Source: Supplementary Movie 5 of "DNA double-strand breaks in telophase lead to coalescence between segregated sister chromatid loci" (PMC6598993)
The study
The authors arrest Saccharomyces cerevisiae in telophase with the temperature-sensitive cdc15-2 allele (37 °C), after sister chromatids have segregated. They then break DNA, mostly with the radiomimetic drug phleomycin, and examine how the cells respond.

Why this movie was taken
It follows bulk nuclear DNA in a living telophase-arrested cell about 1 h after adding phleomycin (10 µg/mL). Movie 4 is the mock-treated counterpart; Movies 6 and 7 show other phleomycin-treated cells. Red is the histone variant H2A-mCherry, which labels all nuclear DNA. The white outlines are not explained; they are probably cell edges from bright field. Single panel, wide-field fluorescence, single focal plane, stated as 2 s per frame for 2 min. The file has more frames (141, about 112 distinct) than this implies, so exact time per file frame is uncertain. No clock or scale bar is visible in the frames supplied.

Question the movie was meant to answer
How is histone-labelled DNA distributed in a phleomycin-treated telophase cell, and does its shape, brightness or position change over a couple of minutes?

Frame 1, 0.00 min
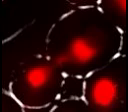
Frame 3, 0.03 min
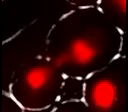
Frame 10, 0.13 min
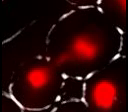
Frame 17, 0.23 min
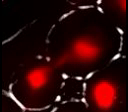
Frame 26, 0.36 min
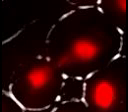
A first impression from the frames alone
A histone-poor strand links the parted sister masses throughout, faintest near the neck and bud side rather than midway. Seen: weak H2A-mCherry signal runs from a broad base on the mother's mass toward the bud's mass. It brightens, bends and thins (thinnest about 1.03-1.09 min, most continuous about 1.26-1.37 and 1.60-1.71 min) without a visible lasting break. Most of the visible strand lies on the mother side, and the bud contributes only a short shoulder. Established: yeast mitosis is closed, so a thin nuclear bridge can persist in a cdc15-2 block. In this arrest bulk chromatin is expected to have segregated. Inference: damage may leave or bring chromatin back into this bridge. The mother-biased asymmetry suggests that one sister extends into the neck, or that the neck constricts the bridge at its faint point. Blur could hide a short gap, and the pre-phleomycin state was not filmed.

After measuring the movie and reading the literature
Faint chromatin bridge is dimmest at the neck
In one DNA-damaged yeast cell a weak thread of histone-labelled chromatin joins the two separated nuclei throughout and looks dimmest where it passes the narrow neck; the authors already report the thread, and the one undamaged cell filmed has a much fainter thread too.

What is not settled comes first. No envelope marker, septin marker or z-stack exists, so why the strand is dim at the neck is untested. When modelled glow from the two masses is subtracted, the minimum falls within 4 px of the neck in only 37 of 60 frames.

The cell is a yeast dumbbell held in telophase, with DNA broken for an hour. Its two histone-labelled masses are joined by a weak strand, and the first reader described it correctly. In 60 of 60 distinct frames the neck signal stands above its surroundings, by 10 grey levels at worst and 22 typically. It exceeds modelled glow in 60 of 60, and a synthetic image without a strand gives no excess. A gap below the resolution limit is still possible.

The dimmest point of the image lies within 3 px of the neck plane in 60 of 60 frames, by a second method too. Brightness there is about 59, against 95 halfway. The strand is faintest near frame 75 and brightest near frame 116. About 47% of that variation follows the mother mass, so focus or nuclear tilt probably contributes; a late rise remains.

The interpretation holds in part. Strands appear in 3 of 3 phleomycin cells, and the one mock cell has nothing of comparable strength. The paper's counts support more bridges after damage. Mother bias says little about which sister supplied the strand: the bud mass sits close to the neck, and at equal distances the bud side is brighter. Steady traffic from mother to bud was not found by a test that detects injected blobs.

The one mock cell shows a faint strand when brightened, on the mother side in all frames and on the bud side in 59-61 of 64. The published mock panels show a faint line. Undamaged arrested cells have a nucleoplasmic bridge, and a long, narrow bridge between nuclear lobes is known in late anaphase. A thin stalk with sparse chromatin or free histone fits all this. The neck minimum is not a rule: Movie 6 is flat and a bulge fills the neck in Movie 7.

The source paper reports this histone-poor bridge, counts it, and prints what appears to be this cell with neck insets marking moving DNA and empty spaces. It does not measure where the bridge is faintest, in what I read. The finding is ordinary. The loose end, a faint strand in a control described as bridge-free, needs more mock cells.

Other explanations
1. One sister's chromatin extends from the mother into the neck, the bud giving a shoulder (about 15%). For: mother-side strand 86-98 against 59 at the neck. Against: at equal distances of 3-12 px the bud side is brighter (80/118/166/222 against 71/85/98/95) because its mass is near; the mock cell has a mother-side strand too. One colour cannot separate sisters.
2. Out-of-focus glow with a true gap at the neck (about 15%). For: glow supplies much of the neck signal; one plane only; the strand is as wide as the blur (12 px) at its minimum. Against: excess in 60/60 frames, none in the strand-free synthetic; that synthetic uses an assumed blur.
3. Free H2A-mCherry in a nucleoplasmic bridge without DNA (about 10% as sole cause, likely a contributor). For: soluble TetR-YFP marks such bridges. Against: a brighter stretch near 0.52 of the distance and bends of up to 4 px, neither decisive.
Separate question, real chromatin traffic along the strand (about 30%). Against: 47% of neck variation follows the mother mass; no consistent lag, where six injected blobs moving steadily from mother to bud were found in 65/100 runs at 10 grey levels and 99/100 at 20. Other speeds or back-and-forth motion are not excluded. For: the late rise at frames 110-122.

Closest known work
PMC6598993 (source, opened by passage): nearest. Same bridge, apparently the same cell, frequency against mock. Left as new: only the brightness profile against the neck plane and the faint strand in its mock cell.
PMC4102450 (opened by passage): in late anaphase the yeast nucleus is a dumbbell whose lobes stay joined by a long, narrow bridge, and shape alone can limit exchange of nucleoplasm. Same stalk geometry; simulation and FLIP data, no chromatin profile and no damage.
PMC12604858 (opened by keyword): double-strand breaks in late mitosis; keyword passages give no bridge profile.
PMC5365125 and PMC2938479 (not opened, abstract openings only): chromatin crossing the neck in an APC arrest; stretching and recoil of sister arms in early anaphase.

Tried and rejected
Complete break at 1.03-1.09 min: rejected at this resolution. Mother bias as a damage effect: not supported. Neck minimum as a general rule: rejected, Movie 6 and post-bulge Movie 7 differ. Neck minimum in glow-subtracted signal: only 37/60 frames. Steady mother-to-bud traffic: not found, with a positive control. Straight-line tracing understated the mock strand; one mock cross-section at x 50-57 was captured by a neighbouring outline and was redone along the strand. My earlier wording that the strand is narrow at the neck is withdrawn: its width there is about 12 px. Cross-movie brightness is a rough comparison (saturated masses, different black levels).

